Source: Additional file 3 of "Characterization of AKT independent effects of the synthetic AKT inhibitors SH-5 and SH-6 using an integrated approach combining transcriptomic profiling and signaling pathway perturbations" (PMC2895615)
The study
The authors treat human colorectal cancer cell lines (SW480, HT29, HCT116) with SH-5 and SH-6, synthetic phosphatidyl inositol phosphate analogs designed to block the kinase AKT. They examine AKT phosphorylation, gene expression, growth and cell morphology.

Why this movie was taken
It is the control recording, for comparison with movies of SH-6-treated cells. It shows SW480 cells given only the solvent, DMSO. Recording began 24 hours after DMSO was added, and the paper's images come from 24 to 48 hours after treatment; the exact time of this clip is not stated. Single bright-field panel with no fluorescent marker, so colours or tints report nothing specific. Pictures were taken every 30 s and played at 25 per second. The file has 525 frames but only about 263 distinct ones, so many frames are probably repeats; if each distinct frame is one picture, the clip covers roughly 2 hours (unsure). No clock or scale bar is visible in the supplied frames; the scale is not given.

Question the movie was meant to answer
How do solvent-treated SW480 cells behave over time, and if any divide, how does the division proceed and what is its outcome?

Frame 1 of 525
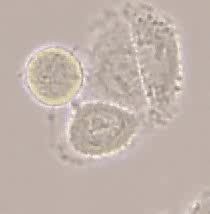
SW480 cells are an adherent human colorectal carcinoma line, and here a small island of four sits on the dish with a fifth at the edge of the field. The line is known to carry mutant APC, KRAS and p53, so it cycles with weak restraint. AKT normally supports survival and growth once its PH domain binds phosphoinositides at the membrane; SH-6 is meant to block that step. These cells received only DMSO, so AKT signalling should be intact, and the movie sets the baseline for movement, adhesion and division.

The island holds cells in different adhesive states. Two are well spread and thin, pressed together along one straight shared border, with granules, probably vesicles or lipid droplets, crowding the outer one. Below them, a thicker, compact cell keeps a tapered contact with its neighbours and shows coarse internal structure, probably nucleus and nucleoli; a faint thin margin lies beside it. The fourth cell is a smooth, refractile sphere. It has probably rounded for mitosis, when cells dismantle adhesions and stiffen their cortex, but no chromosome plate is resolved, so poor attachment or early death remains possible. Its lack of blebs argues against active apoptosis. No division is visible yet.

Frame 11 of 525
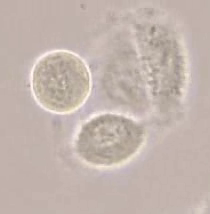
The compact cell seems to be drawing in its last attachments and rounding up. The pointed corner facing the sphere shrinks to a small spike and then disappears. The lower corner smooths out, and its tapered end becomes blunter, leaving a nearly regular oval. This takes roughly four to five minutes. Rising actomyosin tension, together with loosening of focal adhesions, would probably produce this change, as in cells entering mitosis, though a passing contraction is also possible. Its coarse central structure is still there, so nothing shows that the nuclear envelope has broken down. Focus has also moved upward, which may exaggerate the smoothing and explains why the thin neighbours and the faint margin fade.

The spherical cell keeps its size and smooth outline, with no blebs, elongation or furrow. That stability fits a tense mitotic cortex, but its sharper rim and grainier interior are mostly the focus change, and a chromosome plate is still not resolved.

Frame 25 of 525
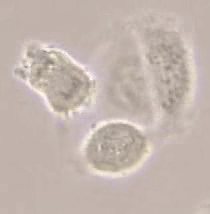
The spherical cell was in mitosis and has now entered anaphase and begun cytokinesis, which settles the earlier doubt about poor attachment or death. It stays round for about half the interval, while dark chromatin masses become distinct toward the pole facing its neighbours, about a minute and a half before any change of shape. Then within roughly three minutes it lengthens and blebs, first at the opposite pole. A waist is starting, indented more deeply on one flank. The dark masses now form an arc that is probably one separated chromosome set, with a clearer spindle midzone behind it; the other set is largely hidden under the blebs.

In other dividing cells, the midzone activates RhoA and myosin at the equator while the polar cortex relaxes, so pressure escapes there as blebs. Blebs confined to the poles of an elongating cell fit this better than apoptosis. The fine spikes at the inner pole may be retraction fibres.

The compact cell becomes rounder, and its coarse nuclear texture breaks into finer grains, possibly prophase or envelope breakdown.

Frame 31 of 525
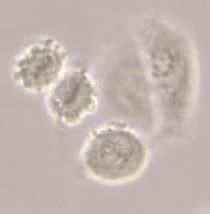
The mitotic cell pinches into two daughters, completing furrow ingression in roughly two minutes. The furrow bites in from both flanks, reduces the waist to a narrow neck, then leaves two rounded bodies. A myosin-driven ring at the equator probably does this. Abscission cannot be judged, because a thin midbody bridge could still join them.

The outer chromosome set, previously hidden, emerges as a dark bar parallel to the inner one, so each daughter receives a chromatin mass. That supports bipolar segregation, although lagging chromosomes or unequal counts would escape this image.

The inner pole starts blebbing as the furrow deepens, and afterward small blebs stud much of both daughters' surfaces. Pressure from contraction and a still-remodelling cortex probably cause this; apoptosis is less likely at this stage.

The compact cell loses its last side corner and rounds further, with small protrusions on its upper edge. Its central granular zone persists, so envelope breakdown remains unproven.

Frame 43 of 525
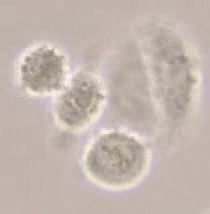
The two daughters are in telophase and early mitotic exit, with their surfaces settling unevenly over roughly six minutes. The outer daughter first retracts its large blebs and becomes nearly smooth, then produces many small knobs again. Individual blebs come and go within a picture or two, as expected when membrane detaches from the cortex and actomyosin then reassembles beneath it. This reversibility, without shrinkage or fragmentation, favours post-division blebbing over apoptosis.

The outer chromosome bar becomes especially clear, then broadens and fades into the granular interior. Decondensation and nuclear reassembly could do this, but overlying blebs and focus also obscure it, and no nuclear rim is resolved. In the inner daughter, a bright curved boundary appears beside the chromatin-containing body and persists, while the lobe beyond it becomes grainy. This is probably a broad bleb filling with cytoplasm, though a membrane fold is possible.

The daughters stay touching, so abscission remains undecided. The compact cell, now almost circular, has probably broken down its nuclear envelope: the granular zone gives way to coarse dark clumps, which then gather into an oblique band across its centre. Condensed chromosomes collecting toward a metaphase plate would look like this, and no nuclear outline remains around them.

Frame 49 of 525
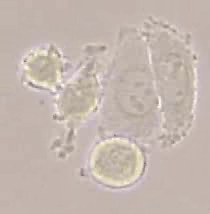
The two daughters are quieting their cortex and re-attaching to the dish, as cells do when mitotic exit lowers contractility and integrin adhesions rebuild. Blebs on both become fewer and smaller, and the inner daughter tapers at its upper end. The focus then drops to the dish in one step, so the sudden outlines are mostly newly visible, not newly grown. At this level the inner daughter has two slender processes with broadened, probably adhesive ends. Dim shadows at both sites beforehand suggest these feet already existed, perhaps guided by retraction fibres left from mitosis. The outer daughter shows a smaller, angular base with short projections.

The curved boundary in the inner daughter briefly closes around a rounded body, possibly a reforming nucleus or a bleb seen end-on.

The compact cell forms a small bleb and retracts it. Until the focus drops, its dark oblique band persists as a jagged bar across the cell centre for about two and a half minutes, which fits chromosomes aligning on a metaphase plate and makes mitosis the best reading. The band then lies out of focus, and the cell shows only a smooth sphere, whereas its flat neighbour shows an oval nucleus with nucleoli-like bodies. The flat pair keeps a tight border and ruffled or spiky free edges.

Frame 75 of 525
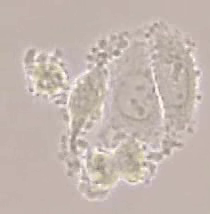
The compact cell was in mitosis, as its chromosome band suggested, and now begins cytokinesis. It stays a smooth sphere for most of the interval, then within about four minutes it lengthens, blebs around much of its margin and is cleft into two broad lobes. Cortical tension probably gives way at anaphase to equatorial contraction and polar release, as in the first division. Both lobes still join at a wide waist, and chromosome separation is not resolved. It begins to lengthen roughly 16 minutes after the dark clumps first appeared in its centre and nearly 30 minutes after it rounded, leaving ample time for chromosomes to align.

The first division's daughters now differ. The inner one flattens into a spindle shape, pulled between two feet that broaden into knobbly, ruffling margins along the flat neighbour and toward the dividing cell; actin protrusion and new adhesions probably drive this. Its sister stays round, repeatedly extending and withdrawing blebs or ruffles, perhaps for lack of stable footholds. Its persistent activity without fragmentation does not indicate death.

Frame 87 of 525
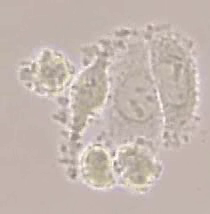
The second mitotic cell completes furrow ingression within a picture or so, making two rounded daughters of roughly similar size, so both mitotic cells in this control have now cleaved in two. The large bleb at the outer pole is withdrawn as the cleft deepens, probably because actomyosin rebuilds beneath its membrane. Small dark bodies lie in the cleft later; they could be blebs or midbody remnants, so abscission is unproven, and chromosome sets are not resolved.

The daughters then calm at different rates over about six minutes. The one nearer the spindle-shaped cell loses its blebs and becomes a smooth oval, while its sister still extends and retracts lobes, including one broad bleb. This probably reflects uneven cortical recovery, not death.

From the first division, the inner daughter stays anchored at both ends, with its flank briefly bulging and smoothing as its lower stalk thickens. Its sister remains round and blebbing. The flat pair keeps its border and intact nuclei.

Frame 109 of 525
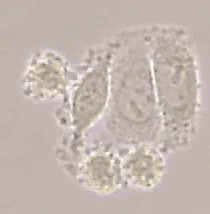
The inner daughter of the first division is flattening into an interphase-like shape, over roughly 11 minutes. Its knobbly flank smooths into a taut spindle between its two anchored ends, its body becomes less refractile, and several dark bodies, probably reforming nucleoli, become distinct inside it. A curved line along the outer side may be the new nuclear rim. Its sister, without such anchorage, throws out larger lobes on its free side, up to a pointed extension, then withdraws them and returns to a sphere studded with small knobs. This probably reflects continued cortical contraction without firm adhesion, and it still shows no fragmentation.

The second division's daughters stay round and become similarly knobbly. The one that had calmed roughens again, so its earlier smoothness was temporary. Small bodies persist in the widening cleft, leaving abscission undecided. Thin, ruffled margins beside the nearer daughter and the spindle cell's lower foot suggest spreading, but their owner is unclear. The flat pair keeps its straight border.

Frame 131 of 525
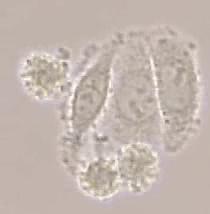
The inner daughter of the first division now has a more convincing interphase nucleus: an arched rim encloses dark, probably nucleolar bodies, strengthening the earlier suggestion of nuclear reassembly. Its tapered ends broaden into the surrounding thin margins as adhesion and actin-driven spreading probably continue. Its sister remains round and knobbly, with changing lobes or ruffles on the side facing it, but gains no obvious stable foothold. Roughly 11 minutes have passed, so the sisters' difference in spreading persists.

The second division's daughters move back together, closing the cleft, so its earlier widening was temporary. Cortical contractions, a remaining midbody bridge or renewed adhesion could draw them together; abscission is still undecided. Both stay rounded and rough. A slender, dark-tipped process now stands between the nearer daughter and the spindle cell, possibly a new adhesive foot, though its owner is uncertain. The flat pair keeps its border while its free edges ruffle.

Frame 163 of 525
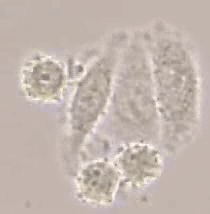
The daughters appear to be rebuilding interphase nuclei while still round, so nuclear reassembly does not depend on spreading. Over roughly 16 minutes, the unattached daughter of the first division gains a rounded internal boundary around one dark central body, probably a nuclear rim and nucleolus. In the second division's daughter nearer the spindle cell, several dark bodies emerge and become bolder, as expected when nucleoli re-form on decondensing chromatin. Its sister shows only one or two uncertain spots. The upward focus drift that softens the flat cells may help reveal these nuclei, and knobs seen end-on could mimic some of the spots.

The spindle cell broadens as its spreading probably continues, and late in the interval a thin strand links it to its round sister. This could be a persisting midbody bridge or a newly touching process, so abscission remains unproven. The second pair also stays in contact. All three round daughters keep changing knobs without fragmenting, which still argues against death.

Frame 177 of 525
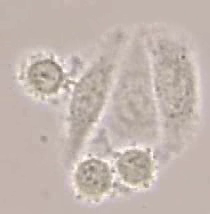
The three round daughters are probably continuing nuclear reassembly while their surfaces become finer-textured, over roughly 7 minutes. In the second division, the daughter nearer the spindle cell keeps the same cluster of dark bodies throughout, which fits nucleoli better than passing surface knobs. Its sister, uncertain before, now shows a persistent dark, elongated body, perhaps a nucleolus or a fold in the new nuclear envelope. Coarse knobs on this pair give way to short projections around smoother bodies, as expected if cortical contractility is falling, though a shift of focus toward mid-cell would sharpen the same outlines.

The first division's unattached daughter gains a stronger curved rim around its central body; this may be the nuclear envelope, but the edge of the rounded cell body could look similar. A beaded strand still reaches its spindle-shaped sister, and small bodies remain in the slightly opened gap between the second pair, so abscission stays unproven. The spindle cell remains spread, and none of the daughters fragments.

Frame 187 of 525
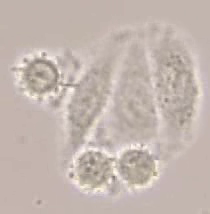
The daughters remain in early interphase-like recovery, and the clearest change over roughly 5 minutes is in the link between the first division's sisters. The beaded strand becomes a straighter, thinner line that keeps reappearing at the same place, which suggests a real tether under some tension. A stretched midbody bridge would do this, but so would a filopodium or retraction fibre anchored on the spindle cell, and no midbody is resolved, so abscission stays open.

The unattached daughter now carries short radial projections around its rim, including one long thin spike on its free side. Actin-based filopodia or microvilli, which store spare membrane in round cells, fit better than broad blebs, and suggest that cortical contraction is giving way to probing.

In the second pair, the nearer daughter keeps its dark bodies and its sister keeps its elongated one, supporting nucleoli or nuclear folds. Both stay round and in near contact, without fragmenting. The spindle cell and flat pair hold their shape.

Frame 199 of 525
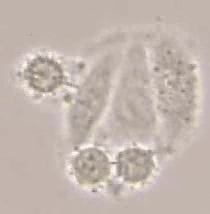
The second division's daughters now appear joined by a thin, straight strand across their cleft, much like the tether in the first pair. Only dots and short stubs crossed the gap at about this level earlier in the interval, roughly 6 minutes in all, and the strand becomes distinct as the gap clears. A strand between each pair of sisters makes persisting midbody bridges more likely, since dividing cells often stay connected long after the furrow closes. However, the second strand is clear only at the end, and touching filopodia could look alike, so abscission stays open.

The first pair's tether persists while its angle shifts slightly as the round daughter moves, suggesting attachment at both ends. That daughter's smooth internal rim becomes beaded and its central body less distinct, so the rim may be partly cell cortex rather than nuclear envelope. In the second pair, the nearer daughter keeps its probable nucleoli. Knobs and probable ruffles still come and go nearby, but the round daughters do not spread or fragment.

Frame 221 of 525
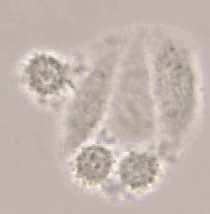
The link between the second division's daughters flickers and then is lost, so abscission may be under way, but the order of events does not prove it. Over roughly 11 minutes, the strand is gone for a picture, returns with a darker, thicker centre that could be a midbody, and then fades. Faint strands cross again two or three times, and once a second pale line lies alongside. A dark knot appears twice beside the daughter nearer the spindle cell, the second time just before the gap clears. A midbody remnant kept by one sister would fit the knot, but filopodia that touch and let go, or a bridge drifting through focus, would also make a link come and go like this.

The farther daughter briefly lengthens away from its sister, then rounds again, slightly displaced and covered in coarse knobs. Its cortex is probably still contracting, so its earlier finer texture was not a lasting calm. Its elongated internal body is no longer distinct, which weakens the nucleolus or nuclear-fold reading, whereas its sister's dark bodies persist as probable nucleoli.

The first pair's tether fades once and returns at a steeper angle, so disappearance alone does not prove severing. The spindle cell stays spread, and no daughter fragments.

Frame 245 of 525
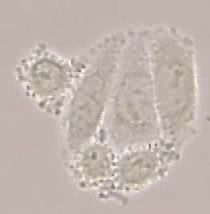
The round daughters are probably re-attaching at their bases while their upper surfaces stay rough. For most of these 12 minutes all three keep changing knobs and fine spikes without spreading much. The focus then drops toward the dish in one step, so the crown of small, dark-tipped projections around each daughter is newly visible rather than newly grown. These are probably short adhesive feet, retraction fibres or low ruffles. Similar dots line the free edges of the flat cells, which argues against fragments of dying cells. The first division's round daughter may therefore not lack footholds, as I said earlier; it simply has not flattened over them.

At this level that daughter shows a curved rim around a dark body, and the farther second-division daughter shows elongated dark bodies within an oval boundary, renewing the case for re-formed nuclei with nucleoli. The first pair's straight tether fades early and does not clearly return, but abscission stays unproven, because dots still crowd both contacts.

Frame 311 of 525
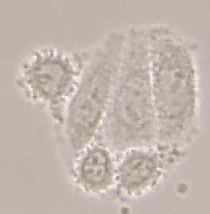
The second division's daughters now have convincing interphase nuclei, although they still have not flattened. Over roughly 33 minutes, the daughter nearer the spindle cell develops a smooth oval rim around several discrete dark bodies that hold their arrangement, as expected for a nuclear envelope enclosing nucleoli. Its sister keeps elongated dark bodies within an oval boundary, so my doubt when they faded earlier was probably a matter of focus or overlying knobs. The first division's round daughter likewise keeps its rim and dark body.

The pair's surfaces also quiet: a looped process beneath them and a lobe on the farther daughter's outer side withdraw, leaving mostly short, fine projections. Falling cortical contractility would explain this. Dots still bridge their cleft, so abscission remains unproven.

The outer flat cell looks grainier and thicker, its body standing out from a thin margin. It may be contracting, but a slight focus rise could contribute, and its dark central bodies persist, so mitotic entry is not shown.

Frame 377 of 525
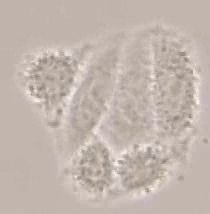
The daughters are in early interphase but still not flattening fully, and their surfaces become rough again over roughly 33 minutes, so the quieting I described was temporary. Short projections now cover the first division's round daughter and hide its nuclear rim. They are probably microvilli or small ruffles holding spare membrane, though a focus rise toward the cells' upper surfaces would also favour them. The nearer second-division daughter keeps its nucleoli-like bodies beneath this texture, so its nucleus is probably just obscured. Its sister lengthens slightly outward late on, perhaps the start of spreading, while the first division's round daughter puts out a looped process at its base, probably a ruffle.

A thin line crosses the second pair's cleft in a single picture late in the interval, among many short spikes that last no longer. A link that brief fits touching filopodia better than a stable midbody bridge, so it says little about abscission either way.

The outer flat cell's graininess comes and goes without rounding, which weakens my suggestion of contraction. The spindle cell stays flattened against its neighbour.

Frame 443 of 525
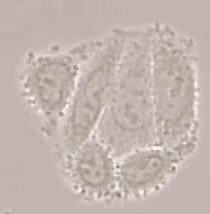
All four daughters are now in interphase with rebuilt nuclei, and the three slow ones are starting to flatten and join the island over roughly 33 minutes. A step in focus toward the dish reveals much of this at once, so the roughness I described as returning was largely the cells' upper surfaces. Afterward, the second division's nearer daughter keeps a closed nuclear rim around several nucleoli, and its sister and the first division's late spreader show similar rims with dark bodies, which supports one nucleus per daughter.

That late spreader takes an angular outline, probably pulled by new adhesions at its corners, while its looped process breaks up into small dots. The farther second-division daughter lengthens briefly, then relaxes. Its edge against the flat neighbours stays dotted for nearly the whole interval and looks smooth and continuous only in the last minute or two, too briefly to show that a lasting cell-cell junction has formed. The second pair's cleft narrows but stays dotted, so abscission is still unproven. The flat pair keeps its nuclei, and no cell dies.

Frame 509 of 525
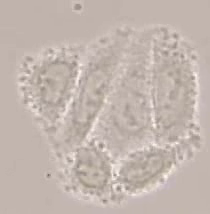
The daughters keep spreading and packing into a coherent island as interphase adhesion takes over from mitotic rounding. Over roughly 33 minutes, the first division's late spreader becomes more triangular and stretches a tapered base along its spindle-shaped sister, so their shared border grows longer and straighter. Actin protrusion and cell-cell contacts, probably cadherin-based, would do this. The second division's farther daughter draws out along the flat pair toward the outer cell's corner, where small protrusions come and go, and its oval nuclear rim lies along the same axis.

That daughter's edge against the flat cells is beaded again almost at once and stays so, as expected for an edge still probing its neighbours. Dots still occupy the second pair's cleft, leaving abscission unproven.

Both observed divisions have thus given two surviving daughters, each apparently with one nucleus, and none re-fuses or fragments. In this solvent control, cytokinesis is quick but respreading is slow and uneven between sisters.

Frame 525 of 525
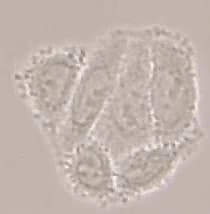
The island has settled into interphase adhesion, and over these last roughly 8 minutes the cells mainly turn over their edges without gaining clear new territory. Small knobs and spikes appear and vanish within a picture or two along the free margins, as expected of short-lived ruffles and filopodia. The first division's late spreader keeps its triangular shape and its straight border with its spindle-shaped sister, while projections gather at its upper corner beside her, probably probing for more contact. The second division's farther daughter stays drawn out along the flat pair toward a ruffling corner, but its beaded edge has not become a stable smooth junction.

All four daughters keep an oval nuclear rim around nucleoli-like bodies, supporting one nucleus each. Short dark dots and strands cross the second pair's cleft at changing places, including one in the last picture, but none holds its position from picture to picture. That turnover fits interdigitating filopodia better than a fixed midbody bridge, though a bridge out of focus is not excluded, so abscission remains undecided. Both solvent-control divisions therefore end with two intact daughters, but chromosome balance and later cycling lie beyond this movie.

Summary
SW480 cells divide by trading adhesion for cortical tension and then reversing the trade. No picture repeats, so at 30 s per picture the clip lasts about 4.4 hours. One cell was already a refractile sphere at the start. From about 9 minutes (frame 19) it elongated and blebbed at its poles, and by about 14 minutes (frame 28) it had cleaved, with a chromatin bar in each half. Its compact neighbour rounded from about 5 minutes, formed a dark central band, probably chromosomes gathering on a metaphase plate, from about 17 minutes (frames 34 to 48), began to elongate at about 33 minutes and cleaved by 38 (frames 67 to 76). Equatorial actomyosin contraction with polar pressure release probably drove both.

Recovery was slower. One first-division daughter was anchored by 24 minutes (frame 49) and flattened by about 54. The other three stayed round and knobbly while probable nuclear rims and nucleoli reappeared between about 80 and 155 minutes. From about 190 minutes to the end they were flattening or elongating into the island. The flat pair kept their border and nuclei, and no cell died. AKT activity was not measured.

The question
Solvent-treated cells stay alive, ruffle at their edges and divide normally as far as bright field shows. Both mitotic cells rounded, cleaved once into two similar daughters (frames 19 to 28 and 67 to 76) and did not re-fuse during the next 4.1 and 3.7 hours. Each daughter ended with apparently one nucleus (frames 443 to 525). The follow-up is long enough to matter: in the paper's three SH-6 movies, sister cells that had cleaved merged again about 1, 3 and nearly 3 hours later. The control therefore shows furrowing that holds. It answers only partly on fidelity and final separation: separated chromosome sets were visible only in the first division, abscission was never proven, and focus steps affect the apparent timing of spreading. Two divisions cannot give a rate, nor three chosen SH-6 movies.

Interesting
1. Sisters respread unevenly. One first-division daughter flattened within about 40 minutes of cleavage, the other only after about three hours. In other epithelial cells, daughters respread along retraction fibres, and oncogenic Ras severs these fibres yet speeds respreading (PMC7614879); SW480 carries mutant KRAS, so unequal loss of fibres between sisters is one possible cause, and contact with the flat neighbour another. The difference is clear, its cause a guess. Track paxillin and actin in many pairs, on micropatterns with and without neighbours.

2. Nuclear reassembly seems separable from spreading, since round daughters showed rims and nucleoli first (frames 163 to 311). This could mean mitotic exit was complete while adhesion lagged. I am moderately sure, because knobs and focus can mimic rims. Image lamin and a nucleolar marker, and vary matrix coating or integrin activity.

3. Thin strands linked both sister pairs. The first pair's was seen in most pictures for about half an hour (frames 163 to 229); the second pair's flickered within minutes (frames 197 to 220), and later crossings lasted a picture or so. The lasting one is the better candidate for a midbody bridge, the brief ones for filopodia. Confidence in their identity is low. Label tubulin, MKLP1 and CHMP4B, and sever strands by laser to test whether they restrain spreading.

